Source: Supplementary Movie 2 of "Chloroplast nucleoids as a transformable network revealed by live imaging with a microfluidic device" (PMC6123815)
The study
The authors film chloroplast nucleoids (complexes of chloroplast DNA with proteins and RNA) in living cells of the unicellular green alga Chlamydomonas reinhardtii, which has one chloroplast per cell, in a control strain and in a mutant with a nucleoid defect.

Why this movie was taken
It follows a single cell through cell/chloroplast division; the strain is not named in the legend but appears to be the wild-type control (CC-124 mt-). The cell is held in a narrow gap of a microfluidic chamber with fresh medium flowing and imaged by confocal microscope as periodic Z-stacks. Single merged panel: yellow is HU:YFP, a chloroplast nucleoid protein fused to YFP, marking the nucleoids; red is chlorophyll autofluorescence, marking the chloroplast. Playback is about 2,000 times real speed; no clock is printed and the frame interval is not stated. Scale bar 10 µm. Many frames are repeats (about 456 distinct of 1366).

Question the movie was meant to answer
How do the number, size, shape, position and movement of chloroplast nucleoids behave over time in a cell whose chloroplast divides?

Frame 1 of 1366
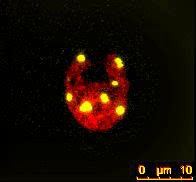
The chloroplast of this Chlamydomonas cell is in its interphase form: a single undivided cup whose lobes surround a chlorophyll-free space, presumably holding the nucleus and central cytoplasm. The cup is about 11 µm wide and 14 µm long, which fits a cell grown well beyond newborn size. Chlorophyll signal is strongest in the thick base, where thylakoids overlap most in depth.

HU:YFP, a DNA-binding nucleoid protein, shows the chloroplast genome packed into about seven discrete nucleoids. One sits at or near each lobe tip, others along the flanks, and two in the base, the largest about 2 µm across, though saturation probably exaggerates its size. The two basal nucleoids flank a small chlorophyll-poor patch that could be the pyrenoid, near which nucleoids often gather in this alga.

From other work, the chloroplast carries roughly 80 genome copies, several per nucleoid, so unequal nucleoid sizes probably reflect unequal DNA content, although HU:YFP reports bound protein rather than DNA directly. Chlamydomonas grows, then divides by multiple fission, and each daughter must inherit part of the one chloroplast along with its DNA. The movie asks whether nucleoids stay as these few compact bodies or reorganise to be shared out. No division furrow is visible yet.

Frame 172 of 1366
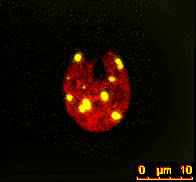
The chloroplast remains a single cup with no furrow, while its nucleoids slowly change shape and largely keep their places. The largest basal nucleoid, compact at first, becomes irregular and now shows two joined lobes. HU:YFP therefore reveals either DNA-protein units beginning to separate or a cluster of adjacent nucleoids loosening; a modest tilt could also expose lobes that were already there. The nucleoid near one lobe tip stays a touching doublet throughout, so paired forms can persist without separating.

A faint HU:YFP speck becomes visible near the cup's inner margin. It could be a small nucleoid shed from a larger one, or one that has moved into view; its source is not seen. The nucleoid on the lower flank shifts by about 1 µm late in the interval.

The chlorophyll-free space narrows early as the lobes widen around it, and the cup broadens slightly. This fits continued chloroplast growth, although slight cell rotation could contribute.

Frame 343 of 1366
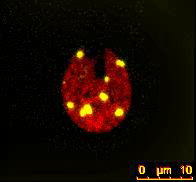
The nucleoids keep remodelling without dividing: the same seven main bodies persist in an undivided chloroplast. The two lobes of the largest basal nucleoid draw into a more compact mass and then show again, still joined. This weakens the earlier idea that they were starting to separate and fits flexible DNA-protein units that cling together. The lobe-tip doublet also rounds up, then elongates again at a new angle, so it is less static than I suggested, although a pair turning toward the viewer would look similar.

On one side of the cup, the flank nucleoid moves more than 1 µm toward the base, mostly early, while the lobe-tip nucleoid shifts slightly the other way. In-plane rotation of a rigid cell cannot explain this, so the nucleoids probably ride on local reshaping of the chloroplast. The faint inner HU:YFP speck gives way to a dim, scattered patch nearer that lobe, perhaps small dispersed nucleoids or a change of depth. The cup widens slightly and its central gap narrows, but there is no furrow.

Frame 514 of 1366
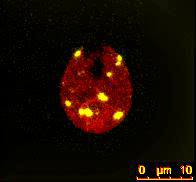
The nucleoids keep their identity but become more visibly composite, as if their DNA-protein units are loosening. The lobe-tip doublet turns from oblique to nearly parallel with the cup margin, and HU:YFP finally resolves it as two beads that still touch. The largest basal nucleoid alternates between compact and bilobed forms and ends as a pinched dumbbell; its basal partner also lengthens. The opposite lobe-tip nucleoid stretches and then shortens, so elongation alone does not commit a nucleoid to dividing. All seven main bodies remain.

By the end, several faint HU:YFP specks appear beside the largest nucleoid and in the nearby flank. They may be small pieces of DNA-protein complex leaving the main bodies, but they are too dim and brief to call dispersal yet.

The chloroplast enlarges slightly, and its chlorophyll-free slot becomes a rounder, more enclosed space with dim chlorophyll across its mouth. The lobes are probably closing over it, although a tilt could contribute. There is still no furrow.

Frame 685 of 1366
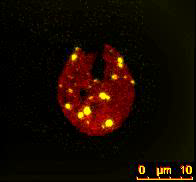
The nucleoids have started to fragment while the chloroplast is still undivided. The dumbbell-shaped basal nucleoid resolves early into two unequal bodies that stay almost touching. Its partner then puts out a smaller attached bead, and the nucleoid near the opposite lobe tip gains a satellite. The doublet pulls apart and comes back into contact, so separation is still reversible.

Short, faint HU:YFP threads cross the mid-chloroplast, followed by more and brighter specks in the flanks and around the base of the gap. More than ten minor bodies are now present and several persist, which strengthens the earlier hint of dispersal. DNA-protein strands are probably being drawn out from large nucleoids and recondensing as small ones, which would spread genomes more evenly before division, though no speck is traced to its parent.

The lower-flank nucleoid slides about 2 µm along the base while its neighbours move less, so whole-cell rotation alone cannot explain it. The central space reopens as a slot, so my suggestion that the lobes were closing was probably wrong; the slot alone does not establish a furrow.

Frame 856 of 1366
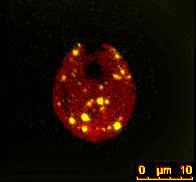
The nucleoids are now splitting and moving apart in a still undivided chloroplast. The doublet near one lobe tip separates early and stays apart, ending about 3 µm apart, so the reversibility I described has given way to lasting separation. The two basal bodies also part, from nearly touching to about 2 µm. The other basal nucleoid's attached bead detaches, and late in the interval more small bodies appear around it, arcing along a dim patch that may be the pyrenoid.

HU:YFP strings and beads form in the opposite lobe, and specks line the base beside a large nucleoid. The upper doublet member shrinks and dims while small bodies gather in the flank below, as if material were leaving it, though depth changes could contribute. Large cores persist, so dispersal is partial. Smaller, more numerous units probably improve the odds that each daughter inherits genomes.

The chloroplast keeps growing while its nucleoids fragment: its outline gains roughly a sixth in projected area, although some flattening could contribute. Its central space shifts between round and slot-like, ending round, with no clear furrow.

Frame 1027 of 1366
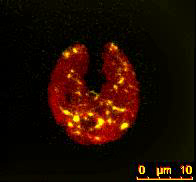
The nucleoids change from scattered beads into a partly thread-like network, the strongest evidence yet that DNA-protein strands are being drawn out of the large bodies. Midway, a beaded HU:YFP string runs from one flank toward the nucleoid cluster near the base, then breaks into a looser tangle. Later, fine threads spread through the flanks and mid-chloroplast, and several basal nucleoids stretch into rods. Bright cores remain, so much of the DNA probably stays condensed. The strings could be chromosomes still joined after replication, or nucleoids lined up along membranes; HU:YFP cannot distinguish these.

Near the base, nucleoids increasingly ring the dim patch, strengthening its reading as the pyrenoid.

The chloroplast broadens to about 16 µm. Only at the end does the chlorophyll bridge across its mouth vanish, leaving a cleft halfway down the cup. This may be the start of chloroplast division, but the gap has opened and closed before and tilt could contribute. The base is still continuous, so nucleoid dispersal precedes any separation of the chloroplast.

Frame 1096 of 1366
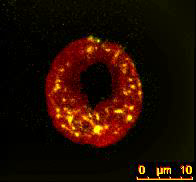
The chloroplast reshapes into a nearly closed ring, while its nucleoids break down further into many small units. The lobes draw together, touch at their tips and then appear continuous in chlorophyll signal, so the open cleft I flagged closes again rather than advancing into a division. A shallow outer notch still marks where the lobes meet, and they may only overlap in projection. The chlorophyll-free space then widens quickly to about 6 by 9 µm. The rounding and the larger space would fit pre-division reorganisation around the nucleus, but the nucleus is unlabelled and protoplast rotation could give a similar view.

HU:YFP in the lobe-tip nucleoids loosens into granular patches, and dozens of small bodies now line the flanks and base, mostly away from the inner margin. The mid-chloroplast strings largely give way to these beads, whereas short threads and one large core persist around the probable pyrenoid. Genomes are therefore more widely spread, though not evenly.

Late on, the inner margin points toward a slight notch in the base, a possible early furrow; the base remains continuous.

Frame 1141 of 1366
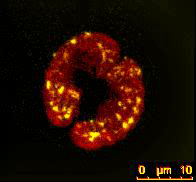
The chloroplast is now dividing: the notch I flagged in the base was a real furrow. It deepens from the outer edge while the inner margin points toward it, and a cleft on the opposite side runs outward from the central space, where the lobes had met. This mouth-side cleft gets nearly across first, midway through the interval, but then grows indistinct, probably because the lobes press together or overlap; separation is not proven there. The base parts completely later, leaving a gap of about 1 µm. Late on, the two halves turn together and shift against each other. FtsZ-based chloroplast division and the cell's cleavage furrow probably act together, though neither is labelled.

HU:YFP shows many dispersed nucleoids on both sides, so each half inherits DNA. The large core stays whole and passes to one half; the bodies that ringed the probable pyrenoid go mostly to the other. Beside the mouth-side cleft, a granular HU:YFP patch at a former lobe tip draws out into a nearly straight strand, briefly 5 to 6 µm long. It could be DNA-protein units aligning along a membrane or unfolding locally. No HU:YFP strand spans the open basal gap. Some bodies in the half without the core end larger and brighter, possibly recondensing, though clustering or depth could explain this.

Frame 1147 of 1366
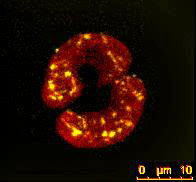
The two chloroplast halves turn together through about 25° while remaining attached on one side. HU:YFP bodies in both halves keep their relative order as they swing round, so they are carried with the chloroplast rather than migrating. The cause could be protoplast movement within the mother wall or the whole cell turning.

The basal gap stays open, but its two ends slide past each other and draw closer. Opposite it, the joined region narrows between the outer notch and a recess in the inner margin, which fits continuing constriction, though chlorophyll there still looks continuous.

Within this rotation, nucleoids also change locally. In one half, they form a clearer ring around a slightly dim patch, including a beaded arc, while the strand near the join shortens from about 4 to 3 µm. In the other, the large core gains a thread about 3 µm long, so it is less inert than I suggested. The ring may surround pyrenoid material, although the pyrenoid in this alga typically dissolves before each chloroplast division and recondenses shortly after (PMC13086578), so a stable scaffold passing through division cannot be assumed. Altered orientation could also reveal these patterns.

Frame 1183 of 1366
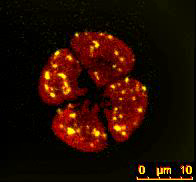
The chloroplast goes through a second round of division: each half splits, making four segments of roughly similar size, as expected from multiple fission. Both new clefts start at the inner margin. In the half with the large core, a slit lengthens outward and cuts through; in the other, inner and outer notches meet slightly later. The first division's joined side also narrows to a faint boundary, though contact may remain there. Meanwhile, chlorophyll-bearing fingers almost free of HU:YFP fill much of the central space, probably lobes reshaping around daughter nuclei and cytoplasm.

Nucleoids are partitioned largely by position. Bright neighbouring bodies end up on opposite sides of the lower cleft, with no HU:YFP strand left across it, and all four segments receive several. The large core again goes whole to one segment. The shares are unequal: the segment with the beaded ring holds about a third of the HU:YFP signal and its sister about a sixth, although saturation and depth make this approximate.

The strand near the old join breaks into separate beads, granular HU:YFP on the other side of the join also gives way to fewer, distinct bodies, and the core's thread disappears. This strengthens the case for recondensation, although depth changes could contribute.

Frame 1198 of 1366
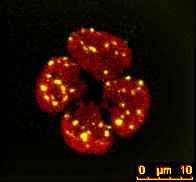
The four chloroplast segments settle as separate units after the second division: no third cleft appears, and the set turns together by roughly 6 to 10° while the segments shift slightly against one another. Nucleoids again ride with their segments. The chlorophyll fingers around the central space shorten or blunt, so those lobes were transient, perhaps as daughter cells round up, though tilt could contribute.

Within segments, HU:YFP bodies continue to compact locally. An elongated pair at the inner edge of one segment becomes a single round bead, and the clustered nucleoid beside the lower cleft rounds up as its satellites separate or merge. This supports recondensation, although an end-on view would also look rounder.

In another segment, the granular arc thins into a nearly closed beaded ring about 4 µm across, while one bead comes to lie apart on its inner side. The ring encloses a chlorophyll-poor patch, which may be a daughter pyrenoid. A faint thread near that segment's edge shows that compaction is incomplete.

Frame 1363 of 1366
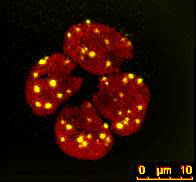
The nucleoids recondense in the four daughter chloroplasts, partly undoing the dispersal that preceded division. The clearest case is the beaded ring. The HU:YFP arc along its inner side breaks into a few beads, which gather into a short rod and then one round body, leaving separate compact nucleoids around the probable pyrenoid. This stepwise merging makes depth change a weaker explanation for compaction. Elsewhere, a rod rounds into a bead with dim neighbours, and the fine specks and threads largely disappear. The number of resolvable bodies falls only modestly, from roughly 50 to 45, so most stay separate while they brighten and round up. DNA-protein strands are probably being repacked, so dispersal looks tied to partitioning, though HU:YFP cannot show how DNA content changes.

Compaction is not uniform: the largest nucleoid in one segment resolves late into touching smaller bodies, recalling the earlier composite cores.

The segments grow by roughly a sixth in projected area and some inner margins become notched, perhaps as each rebuilds its cup around a daughter nucleus. No further division or release of daughter cells is visible.

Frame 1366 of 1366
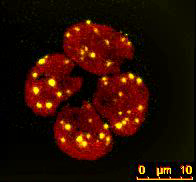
The daughter chloroplasts are essentially unchanged over this very short interval: four separate segments, with their nucleoids holding their places to within a few tenths of a micrometre. The touching pair in one segment neither merges nor parts, and no HU:YFP threads return, so the compact state outlasts division at least this long.

The return toward the interphase state is incomplete. Each segment still shows about 9 to 14 HU:YFP bodies, averaging roughly a quarter of the projected area of the mother's original nucleoids, whereas the undivided chloroplast began with about seven main ones. Further merging may follow as the daughters mature, but the movie ends before that or daughter release.

Across the whole sequence, a few large nucleoids loosen into threads and many small bodies before the chloroplast divides, then compact again within the daughters. Dispersal probably lets simple positional partitioning give every daughter some genomes without a dedicated segregation apparatus, although this movie does not test that.

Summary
A Chlamydomonas cell passes its single chloroplast and that chloroplast's DNA to daughters by multiple fission. Times are frame numbers because the movie has no clock. At frame 1 the cup-shaped chloroplast holds about seven compact, HU:YFP-marked nucleoids. They flex and become visibly composite through frame 514, then fragment, separate and spread as beads and threads (685–1027). The chloroplast meanwhile grows, its outline slightly more than doubling in projected area by 1096, when dozens of small bodies occupy a nearly ring-shaped, still undivided chloroplast. Division is much quicker: a cleft nearly crosses the former cup mouth, the base parts by 1141, the halves turn together, and a second round gives four segments by 1183. Nucleoids ride with their segments, so position largely determines inheritance, and every segment receives several. Threads then fade and bodies round up and merge, leaving about 9 to 14 mostly compact nucleoids per segment at 1366. Dispersal probably makes simple positional partitioning reliable, but daughter release and the restored interphase state are not seen.

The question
The movie answers the question clearly for this cell. Nucleoids begin few, large and compact, shifting slowly by a micrometre or two (1–514). They loosen, split and form transient threads (685–1027), becoming many and small before a clear furrow appears (1096). During both divisions they travel mainly with the chloroplast (1141–1183), and afterwards they become compact again (1198–1366). The number of resolvable bodies rises from about seven to roughly 50 and falls only to about 45 across four daughters. Their mean projected area drops from about 2 to 0.4 µm² and recovers only to about 0.55, so recondensation is partial. Exact counts and lineages remain uncertain because bodies overlap in projection, saturate or fade. Two companion movies help. In Supplementary Movie 1, several chloroplasts carry many small nucleoids before dividing and fewer, brighter ones per daughter afterwards. In Supplementary Movie 3, the mutant's single large nucleoid does not disperse and goes to one daughter only. Together they support a link between dispersal and shared inheritance, but without DNA staining or targeted perturbation they do not show genome copy number or necessity.

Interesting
1. One large core survives dispersal and passes whole through both divisions (1096–1183), and the four segments' HU:YFP shares range from about a sixth to a third. Some genomes may resist unpacking, making inheritance unequal. I am fairly confident of the core's persistence, less of its DNA content. Calibrated DNA staining or labelled chloroplast loci, followed across many divisions, would test this.

2. Nucleoids ring a dim patch before division, with about two-thirds of the surrounding chlorophyll signal, and a similar ring in one daughter condenses into separate beads (1027–1363). The pyrenoid may anchor or exclude nucleoids. Confidence is moderate because the pyrenoid is unlabelled, and it typically dissolves before each chloroplast division and recondenses after (PMC13086578). Co-imaging tagged EPYC1 or Rubisco, and filming cells whose pyrenoid fails to dissolve, would test whether the rings follow it.

3. Dispersal starts well before furrowing, whereas compaction becomes evident around the second division. Between the two divisions only local threads appear, including a strand up to 5 to 6 µm long beside the mouth-side cleft that later breaks into beads (1126–1162), rather than a second general dispersal. A cell-cycle signal, rather than constriction itself, may control packing. The order is clear; the cause is speculative. Filming synchronised cells with chloroplast FtsZ disrupted or the nuclear cell cycle arrested, alongside DNA-replication labelling, could separate these possibilities.

